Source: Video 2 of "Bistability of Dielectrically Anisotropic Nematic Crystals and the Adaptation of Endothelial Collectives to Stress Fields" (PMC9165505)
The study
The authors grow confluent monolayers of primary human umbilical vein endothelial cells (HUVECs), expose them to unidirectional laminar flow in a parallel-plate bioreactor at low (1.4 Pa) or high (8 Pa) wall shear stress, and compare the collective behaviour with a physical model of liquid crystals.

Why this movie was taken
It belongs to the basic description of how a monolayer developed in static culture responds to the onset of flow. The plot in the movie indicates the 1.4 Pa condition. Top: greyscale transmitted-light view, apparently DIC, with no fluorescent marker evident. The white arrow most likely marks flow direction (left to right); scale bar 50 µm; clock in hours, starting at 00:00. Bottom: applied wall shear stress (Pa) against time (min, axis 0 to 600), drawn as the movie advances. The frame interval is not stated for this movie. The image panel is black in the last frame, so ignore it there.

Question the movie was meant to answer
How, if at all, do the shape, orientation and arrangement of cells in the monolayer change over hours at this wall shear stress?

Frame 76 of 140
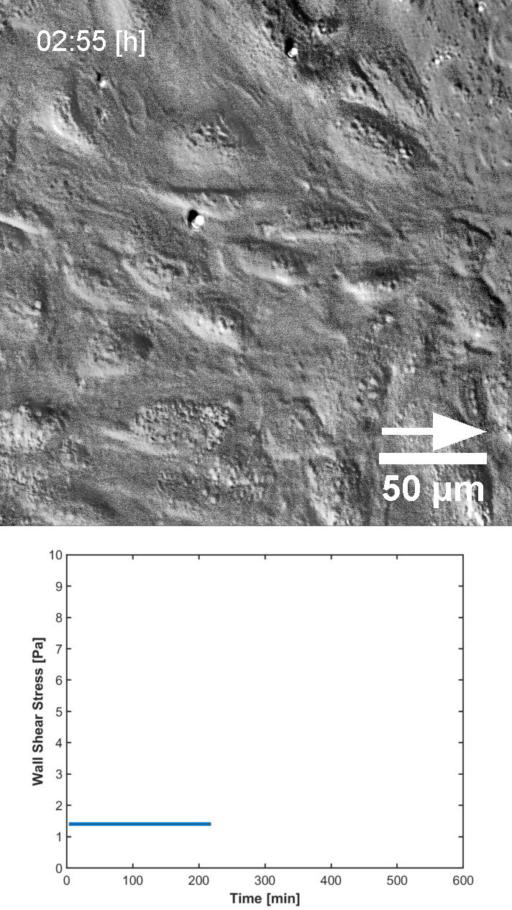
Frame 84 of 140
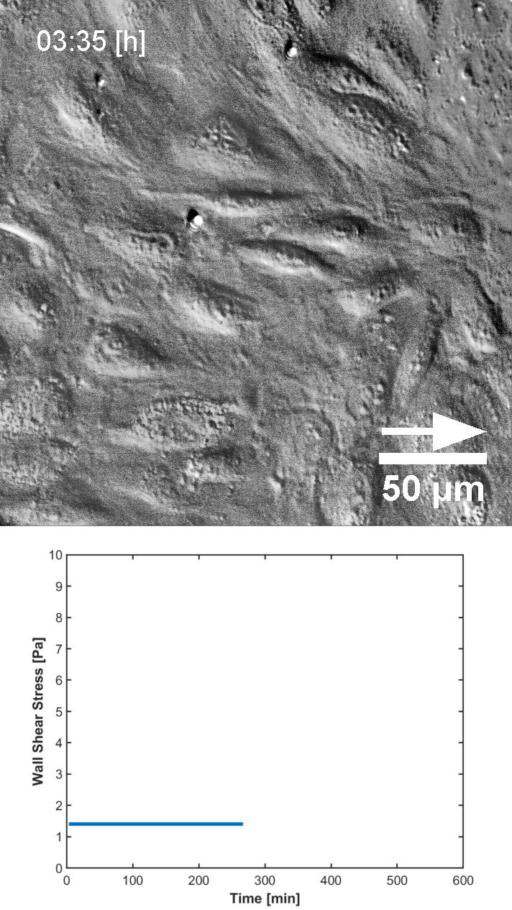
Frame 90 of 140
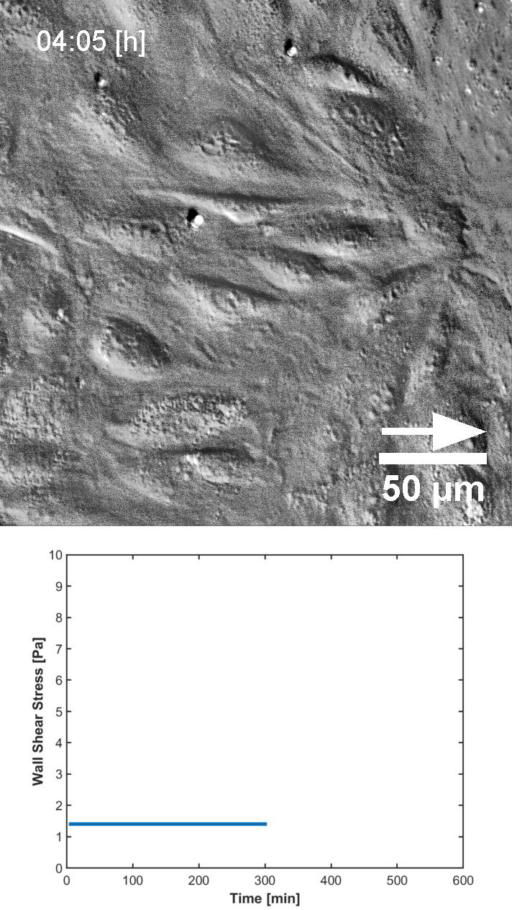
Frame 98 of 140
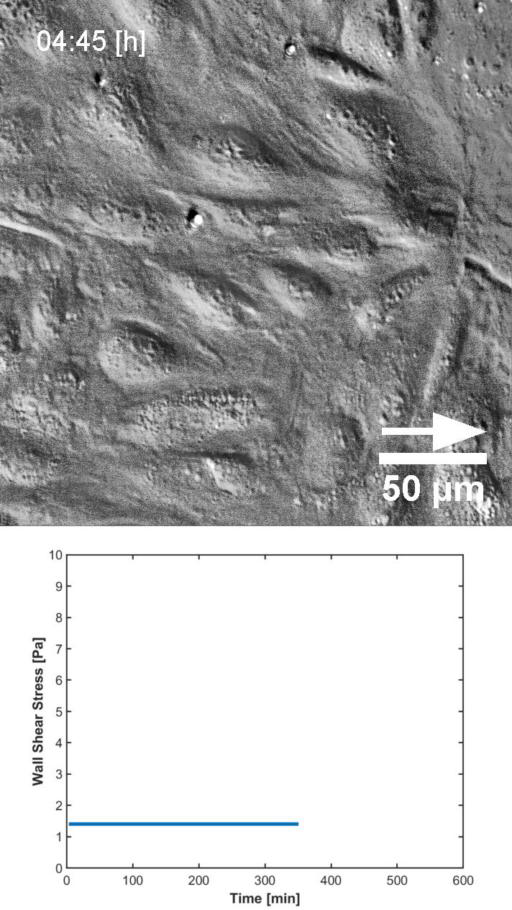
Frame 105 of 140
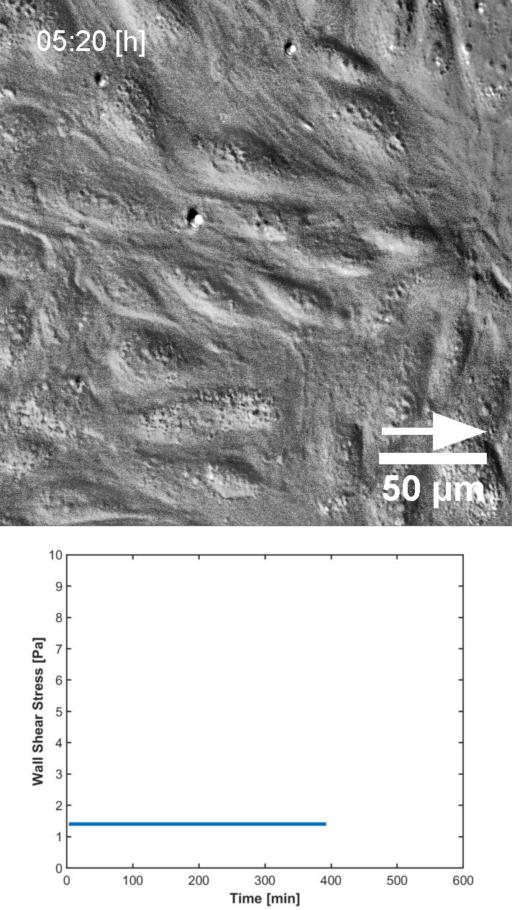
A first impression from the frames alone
Multicellular meeting point behaves like an orientational defect where margins converge and are remodelled. Seen: streamwise cells, an oblique upper cell, the cross-flow cell and a margin leading downstream converge near one place from about 03:55. The upper cell's margin passes through a right-angled step (03:55), a serrated edge (04:05) and a smooth lobe (04:20), then straightens across the flow by 04:45, and the point shifts sideways after 05:00. Inference: conflicting axes may concentrate junctional tension here, so a defect in the cell pattern could be a site of contact remodelling. The defect's type and charge cannot be assigned from DIC.

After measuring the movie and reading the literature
Cell borders reshape where differently pointing cells meet
At one spot where differently pointing vessel-lining cells meet, the borders reshape over about an hour; a brief flaw in cell alignment may lie nearby, but its detection is fragile and nothing shows that it drives the reshaping.

The decisive tests for this claim cannot be run here. A defect as a site of contact remodelling needs labelled junctions, segmented ordinary vertices, local stress and leakage; the movie is unlabelled DIC. The substitutes I could run came out mostly against it.

What is seen is one event in one field. Cells with conflicting axes meet at the right, and the upper margin passes through a step (03:55), a serrated edge, a smooth lobe and a straight cross-flow edge (04:45), then shifts and blurs. It moves upstream by roughly 16 um. Debris stays fixed, and the only stage jump comes later. The observation is therefore confirmed.

The defect is uncertain. Averaging three frames gives a +1/2 signal during frames 88-98, about 16 um from the meeting point and near the tip of the cross-flow cell, with a -1/2 partner at the end. It resists changes of smoothing and contrast, and phase-scrambled movies lack such tracks. But single frames mostly give zero, and correcting the image-wide gradient bias leaves 1, 4 or 8 of 24 frames depending on scale. At coarser scales it also fails to disappear at frame 99, so pair annihilation is not established. DIC shading is as likely as a true defect.

The remodelling link is weaker. The meeting point changes faster than contrast-matched sites (0.49 vs 0.70, 9th percentile), but continues so after the signal is lost; the putative core is average during it (52nd percentile) and faster afterwards (5th). Of seven long-lived defect tracks in this movie, five change slower than matched sites and two, forming one pair, faster. Pooled defects are slower than background in S2 and S3 and marginally faster in S5. These are image-texture changes, not junction turnover.

The simplest account is an ordinary moving endothelial border where an aligned patch meets a cross-flow cell; an advancing lamella is inferred, not shown.

The source paper does not report this event. Figures 1-5 and Supplementary Figures S4, S11 and S12 show orientation, average and patchy stress, phosphorylation by condition and simulated low-order spots, but no mapped cellular defect. The nearest opened paper, PMC12518141, already describes half-charge defect pairs in aortic endothelium aligning at 1.5 Pa; PMC7815704 describes intermittent junctional lamellipodia in shear adaptation. All that remains possibly new is a causal link between defect and contact remodelling, which is untested at the junction level and unsupported here.

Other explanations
1. A defect concentrates junctional tension and drives remodelling (first reader). Needed tests: junction turnover at defects vs segmented vertices, local stress, leakage; none can be run on unlabelled DIC. Image proxy came out against it. For: overlap in time; mean stress in the paper's 1.4 Pa fields peaks at about 3 h and is raised until about 5 h. About 7%. 
2. The half-charge signal is mostly DIC shading from one bright/dark cross-flow cell. For: whitening leaves 1-8 of 24 frames, single-frame winding mostly zero, pairs also form at debris. Against: stable over smoothing and normalisation; whitening also removes real alignment, so it is not decisive. About 55%; compatible with the best explanation of the margin. 
3. Ordinary multicellular vertex or rosette resolving. Cannot be separated from the best explanation without junction labels. 
4. Focus, drift or splice. Against: fixed debris, steady intensity. Under 5%.

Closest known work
PMC12518141 (opened by passages) is nearest: human aortic endothelium at 15 dyn/cm2 (1.5 Pa), phase contrast, 40 mm2, half-charge defects in bound pairs that nucleate and annihilate during alignment. Same: defects in an endothelial layer aligning at nearly this shear. Differs: cell source and scale; no junction remodelling at individual defects in the passages read. Left as new: only a possible link between a defect and contact remodelling, which our data do not support. 
PMC7815704 (opened by passages): junction-associated intermittent lamellipodia in shear adaptation and migration. Same: intermittent margin remodelling; differs: labelled junctions, no defects. 
PMC13469578 (abstract only): defects, localised stress and holes in MDCK layers; differs: epithelia. 
PMC7904563 (abstract only): tracer transport at tricellular junctions; no orientation defect. 
PMC11500814 (abstract only): tension remodelling and rosettes, epithelial model.

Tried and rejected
Single-frame winding at preset centres: mostly zero. Template tracking of debris: poor correlations, replaced by brightness peak. Absolute difference: high (80-96th percentile at lag 1 for four points around the contact in frames 85-105) but scales with contrast; the same local correlation measure without matching gave 6th-43rd percentile at those points. Pooled defects vs contrast-matched background: S2 0.712 vs 0.687, S3 0.598 vs 0.567, S5 0.715 vs 0.722; with low coherence also matched: S2 0.707 vs 0.698, S3 0.600 vs 0.577, S5 0.714 vs 0.722. S5 leans slightly towards faster change at defects; S2 and S3 lean the other way. Pooled points are not independent. Gradient whitening to test DIC bias weakened the defect. Comparison sites are image-matched, not segmented ordinary vertices.

